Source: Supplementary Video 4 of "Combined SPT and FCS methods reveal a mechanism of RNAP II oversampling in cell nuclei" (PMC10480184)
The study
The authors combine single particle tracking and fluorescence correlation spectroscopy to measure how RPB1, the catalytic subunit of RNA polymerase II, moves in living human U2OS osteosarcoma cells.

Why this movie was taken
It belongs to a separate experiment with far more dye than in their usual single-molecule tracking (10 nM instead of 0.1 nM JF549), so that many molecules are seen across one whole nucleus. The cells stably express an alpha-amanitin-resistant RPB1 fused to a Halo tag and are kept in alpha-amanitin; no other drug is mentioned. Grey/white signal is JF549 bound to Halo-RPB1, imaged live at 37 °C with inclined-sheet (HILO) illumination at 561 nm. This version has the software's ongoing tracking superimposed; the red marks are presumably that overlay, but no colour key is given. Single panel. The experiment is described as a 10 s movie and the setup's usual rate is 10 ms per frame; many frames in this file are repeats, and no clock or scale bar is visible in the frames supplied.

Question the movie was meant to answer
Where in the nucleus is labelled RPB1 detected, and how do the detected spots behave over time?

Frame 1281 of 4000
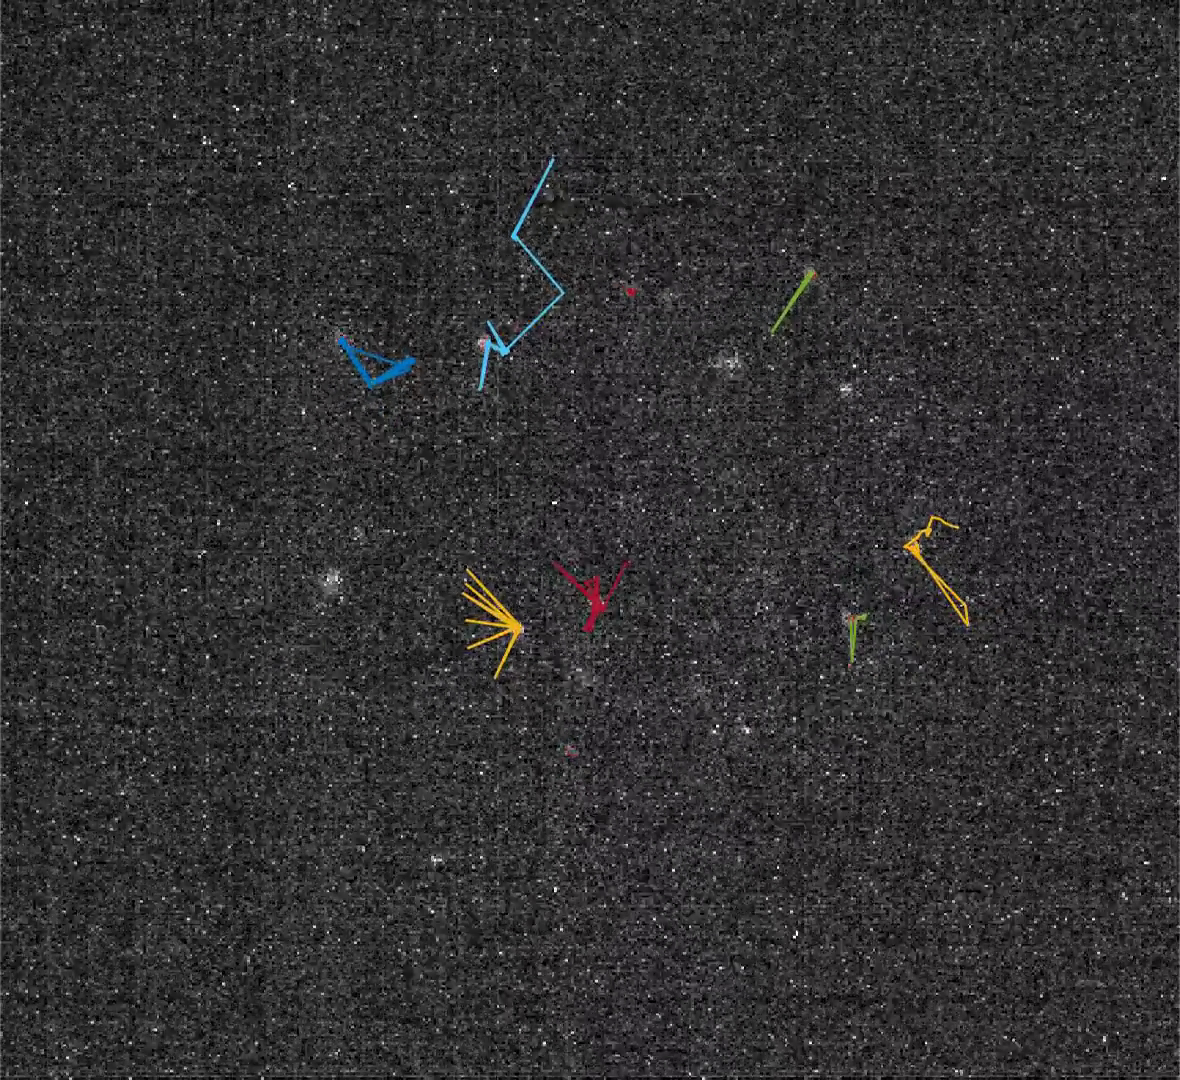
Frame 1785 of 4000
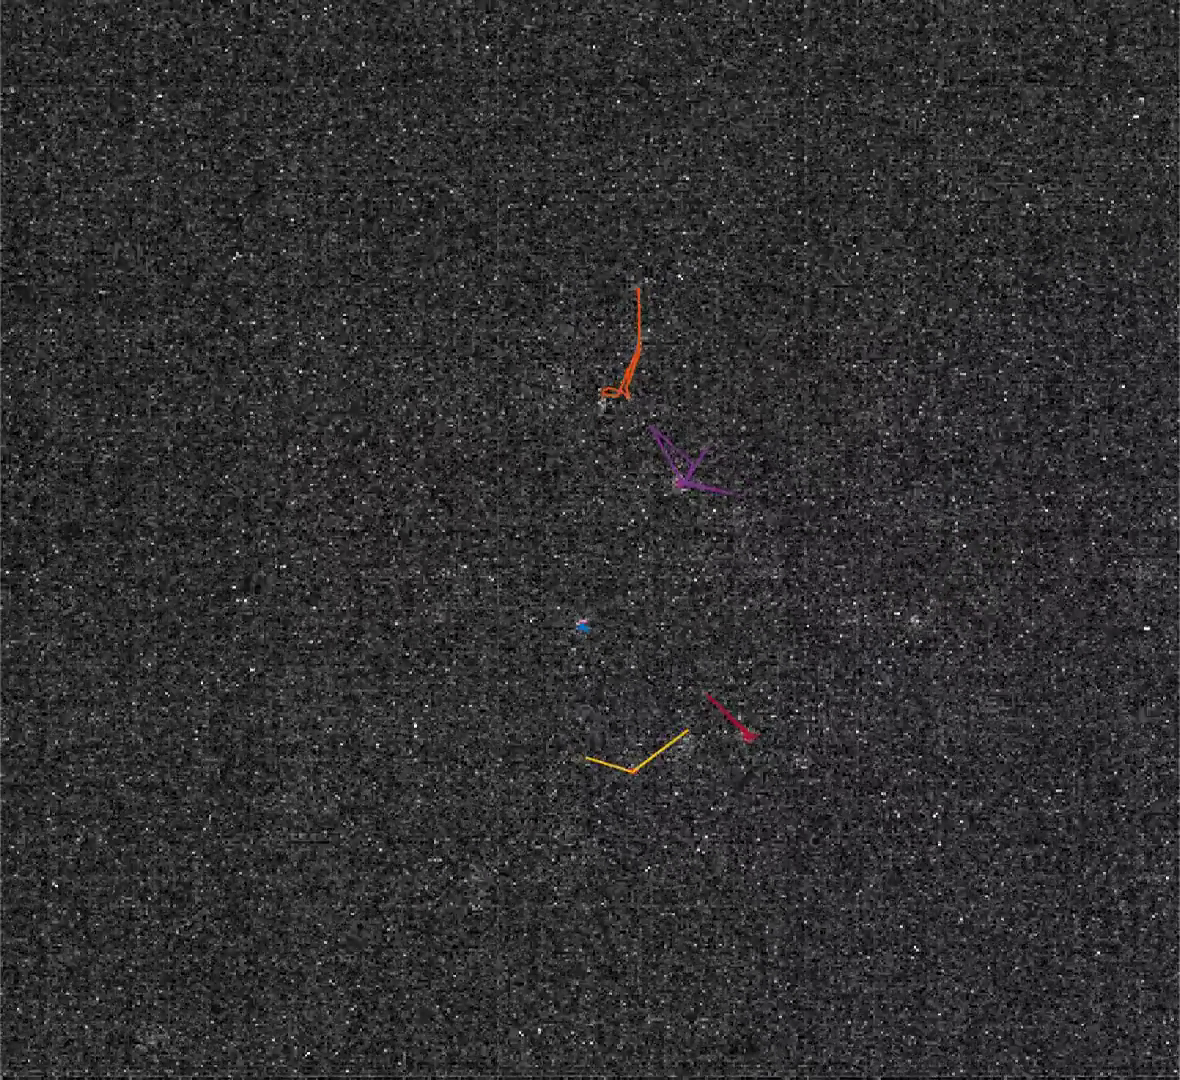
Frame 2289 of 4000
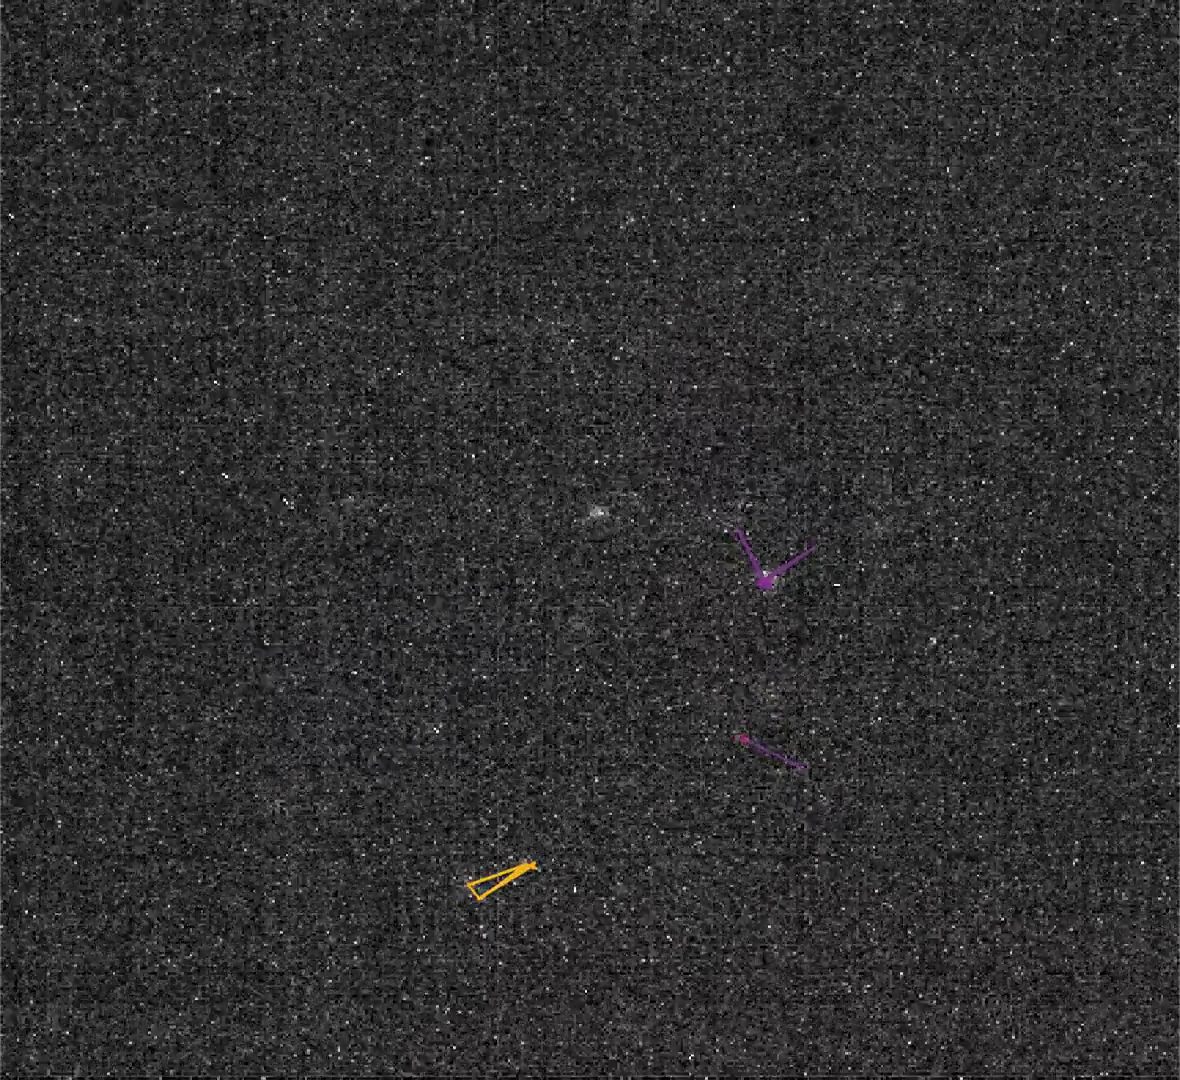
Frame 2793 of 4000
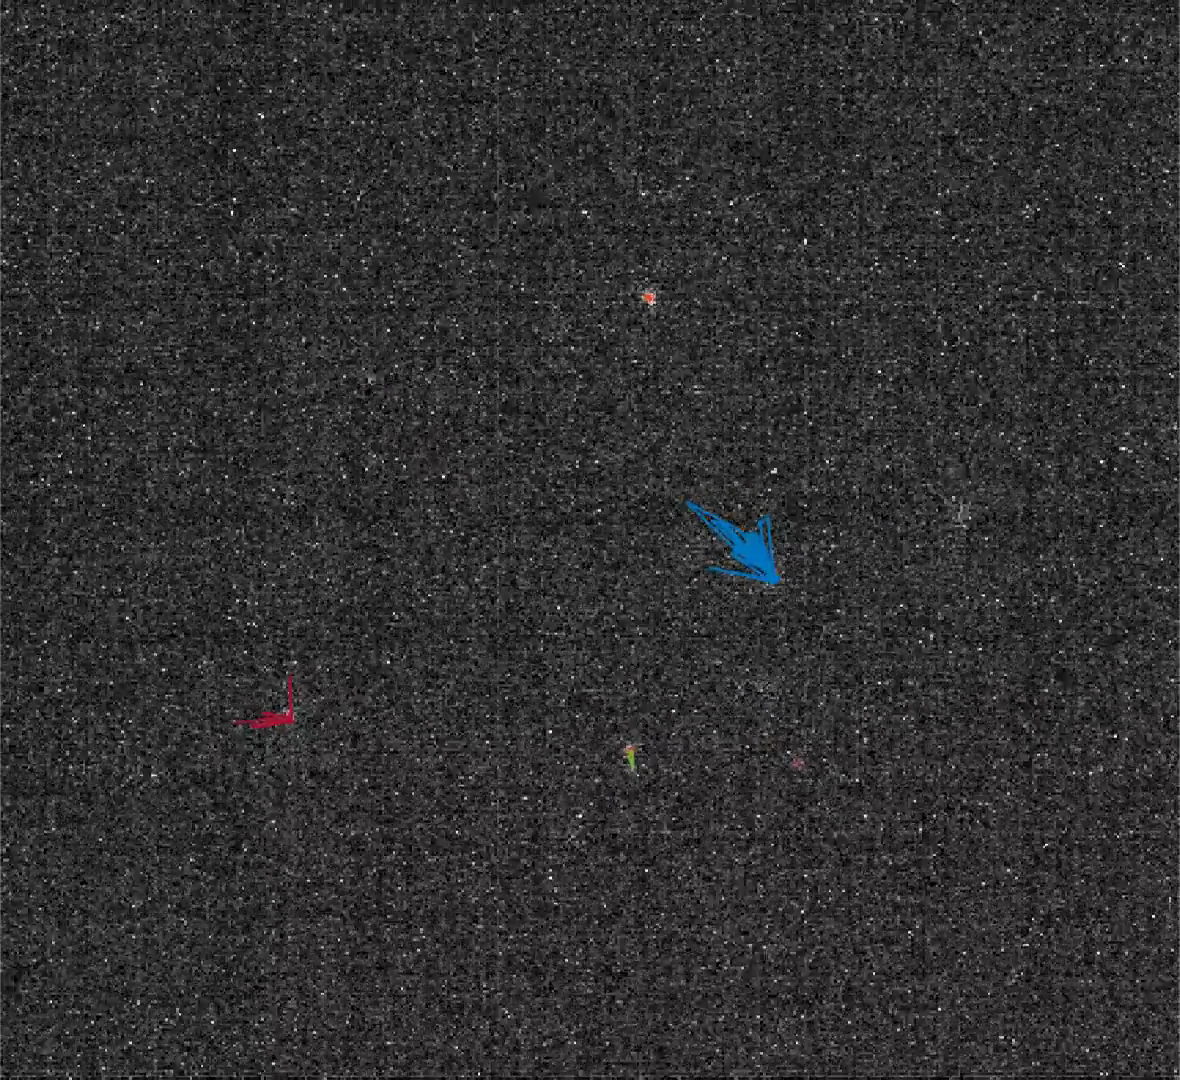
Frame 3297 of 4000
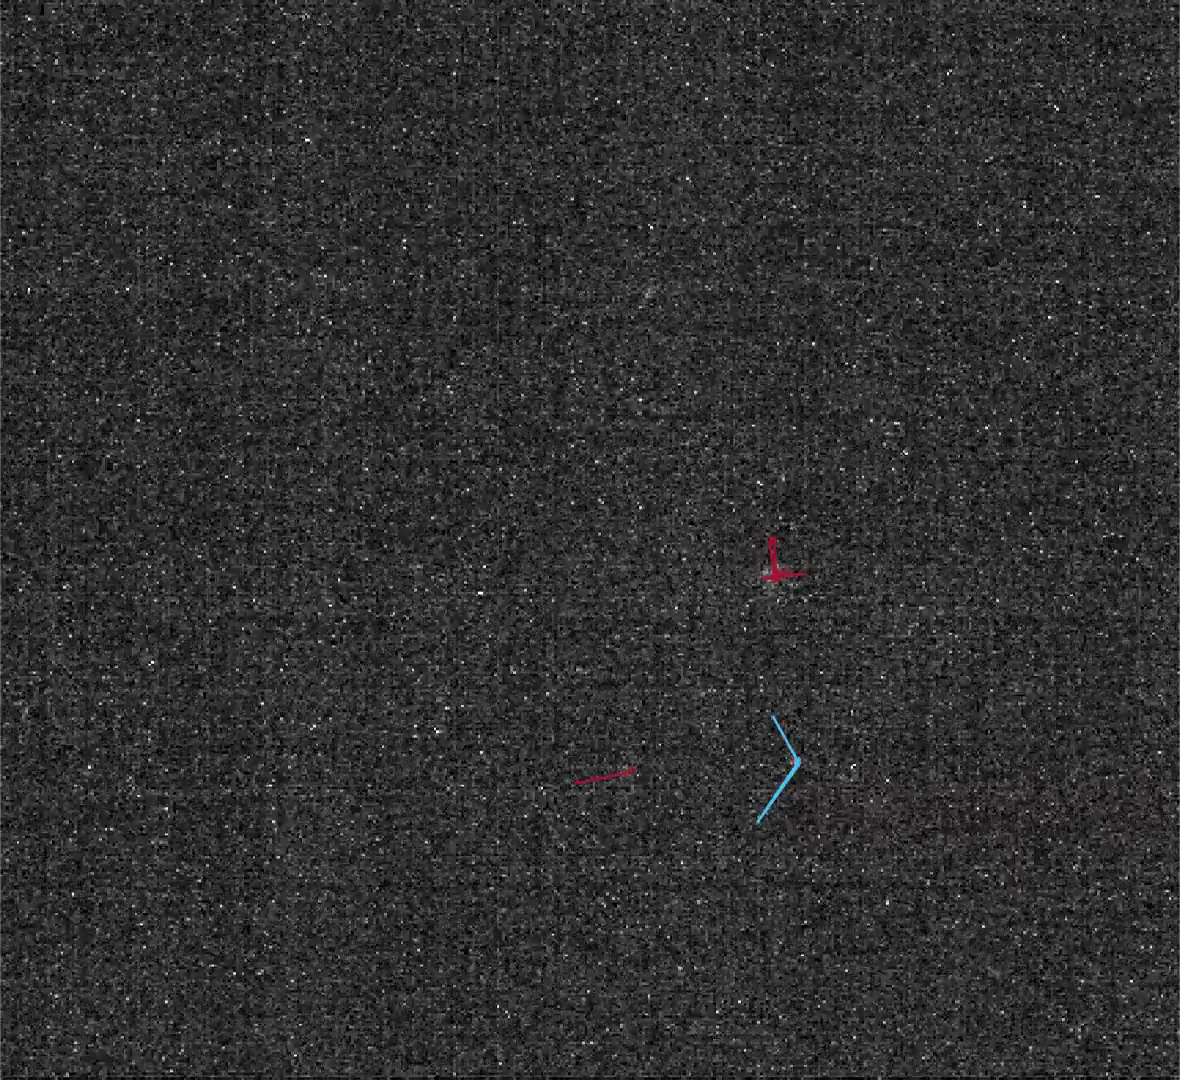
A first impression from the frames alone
A long, winding, short-stepped RPB1 path at low density: a candidate real mobile or intermediate-mobility polymerase. Seen: by frame 2168 a path made of many short, curling steps runs from right of centre down toward the lower-right held pair, where further links join it. It was absent at 2054 and differs from the straight spokes elsewhere. Few spots are visible then, so linking of many different neighbours is less likely than in the early tangles. The notes do not describe it. Inference: RPB1 may explore locally, moving more slowly than free diffusion and faster than held sites, before reaching a site that is already occupied. Haze visible nearby at 2054 could instead have given wandering false detections.

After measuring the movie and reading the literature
One real roaming polymerase, then a tracker swap
In one track of one cell, the middle of the winding line follows a real moving spot of RNA polymerase II at roughly the speed expected of free polymerase, while its apparent arrival at an occupied site is most likely a jump made by the tracking software.

The first reader asked whether one curling path, drawn late in the movie when few molecules remain lit, follows a real polymerase. Its winding middle part does. This rests on one track in one nucleus, sampled every seventh file frame, so the spot's identity between kept frames is untested.

The path starts at frame 2129. A compact spot above SNR 5 sits at its growing tip in four of six kept frames, 2136 to 2157; 2129 and 2164 are weak. A strict search for moving chains in frames 1700-2700 finds this one alone; shuffled frame order yields a chain in 6 of 60 trials at SNR 4.8 and none at 5.5. I set those criteria after seeing the path. A looser search showed no excess over shuffling, and a simpler disc score was mixed. Video 3, the same acquisition without track lines, shows the same trail. The spot may date from 2101, but a blank at 2122 leaves that open.

The biological reading narrows. The spot moves 0.56 um rms per seven file frames, a held spot 0.10 um. Its diffusion coefficient is about 2-4 um2/s, depending on the unknown repeat rate of the file. That is near the published value for free RPB1, 3.8 um2/s, and above the source paper's near-Brownian class at 0.5. Path vertices show no plateau, though the spot's displacement falls at the longest lag, so confinement is unlikely rather than excluded.

Arrival at an occupied site is not supported. The path enters by a 1.35 um link and leaves by 1.01 um, against a usual step of 0.27 um. The held site was lit before the link and is not visibly brighter after, a weak test under the overlay. The track then hops among three fixed spots. These look like the spurious connections the authors warn about.

Of four other movies, one independent recording, Video 1, shows a comparable roaming molecule (median squared displacement 0.045, 0.128, 0.163 um2 at lags 1-3); immobile Video 2 stays at 0.001-0.002. Fig 5B and 5C already plot such tracks and their population; Fig 6B shows this acquisition's tangles.

So this is a genuine but ordinary mobile RPB1. The remaining use is a caution: this one displayed trajectory mixes real diffusion with probable false attachments, so its free-to-held transition should not be read literally. The raw stack, tracked with a smaller linking radius, would settle speed, early segment and ending.

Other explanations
Not mutually exclusive.
1) Chained noise or haze: about 7%. Against: spot visible by eye, 0 of 60 shuffles at SNR 5.5. For: weak points at 2129 and 2164, random fixed-disc scores up to 7.4.
2) Hand-off between different mobile molecules: about 12% for 2136-2157, much more open for 2101-2129. Only about 2.5 detections above SNR 5.5 per frame in the whole field, but intermediate raw frames were not seen.
3) Confined or intermediate-mobility exploration: about 15%. For: MSD falls from 0.82 to 0.66 um2 at the longest lag; the factor-two timing doubt allows lower D; 28% of vertex turns exceed 90 deg. Against: orange part and vertex MSD show no plateau, and D is nearer the free value than the bound one.
4) Real delivery to an occupied site: about 5%. Last link 1.0 um, no brightening seen, both weak evidence.
5) Stage drift: excluded for this interval; a held spot nearby moves 0.10 um rms over the same lag.
6) Free dye or a non-RPB1 particle: about 3%; untested, no no-Halo control.

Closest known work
Nearest: PMC10480184 (source, opened): same cells and label, reports mobile near-Brownian RPB1 and warns of spurious links. It does not single out this path, and its fast SPT population is slower (0.5 um2/s) than our 2-4 um2/s, a disagreement we cannot resolve without the frame interval.
PMC10442225 (opened): RPB1 tracking at 5.5 ms finds bound (<0.1 um2/s) and free populations (3.8 um2/s in nucleoplasm); population analysis in a different cell system.
PMC6522219 (opened passages): two-state Pol II tracking, Dfree 3.5 um2/s as its model value.
PMC4095940 (opened passages): local versus global exploration by P-TEFb and c-Myc, other proteins.
PMC5907143 (abstract only): linking errors when molecules move fast relative to density.
Left as new: only the pixel-level dissection of this one path.

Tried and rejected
Full image matching of Video 3 and a first Video 1/2 measurement gave no output; repeated in lighter form. Undecoded frames cannot be seen: the viewer returns the nearest kept frame. The fixed-disc score was mixed and fails at 2129 (0.8, only 10 unmasked pixels). The loose chain search showed no excess at SNR 4.2 and dropped this chain at 5.3, so other late 'paths' are not claimed. Video 3 looks thresholded and time-blended, so it was not used for brightness or speed and may share the authors' processing. In Video 1, mean MSD (0.14, 0.20, 0.27, 0.27 um2) exceeds the median because brightest-peak tracking includes outliers; it flattens at lag 4.

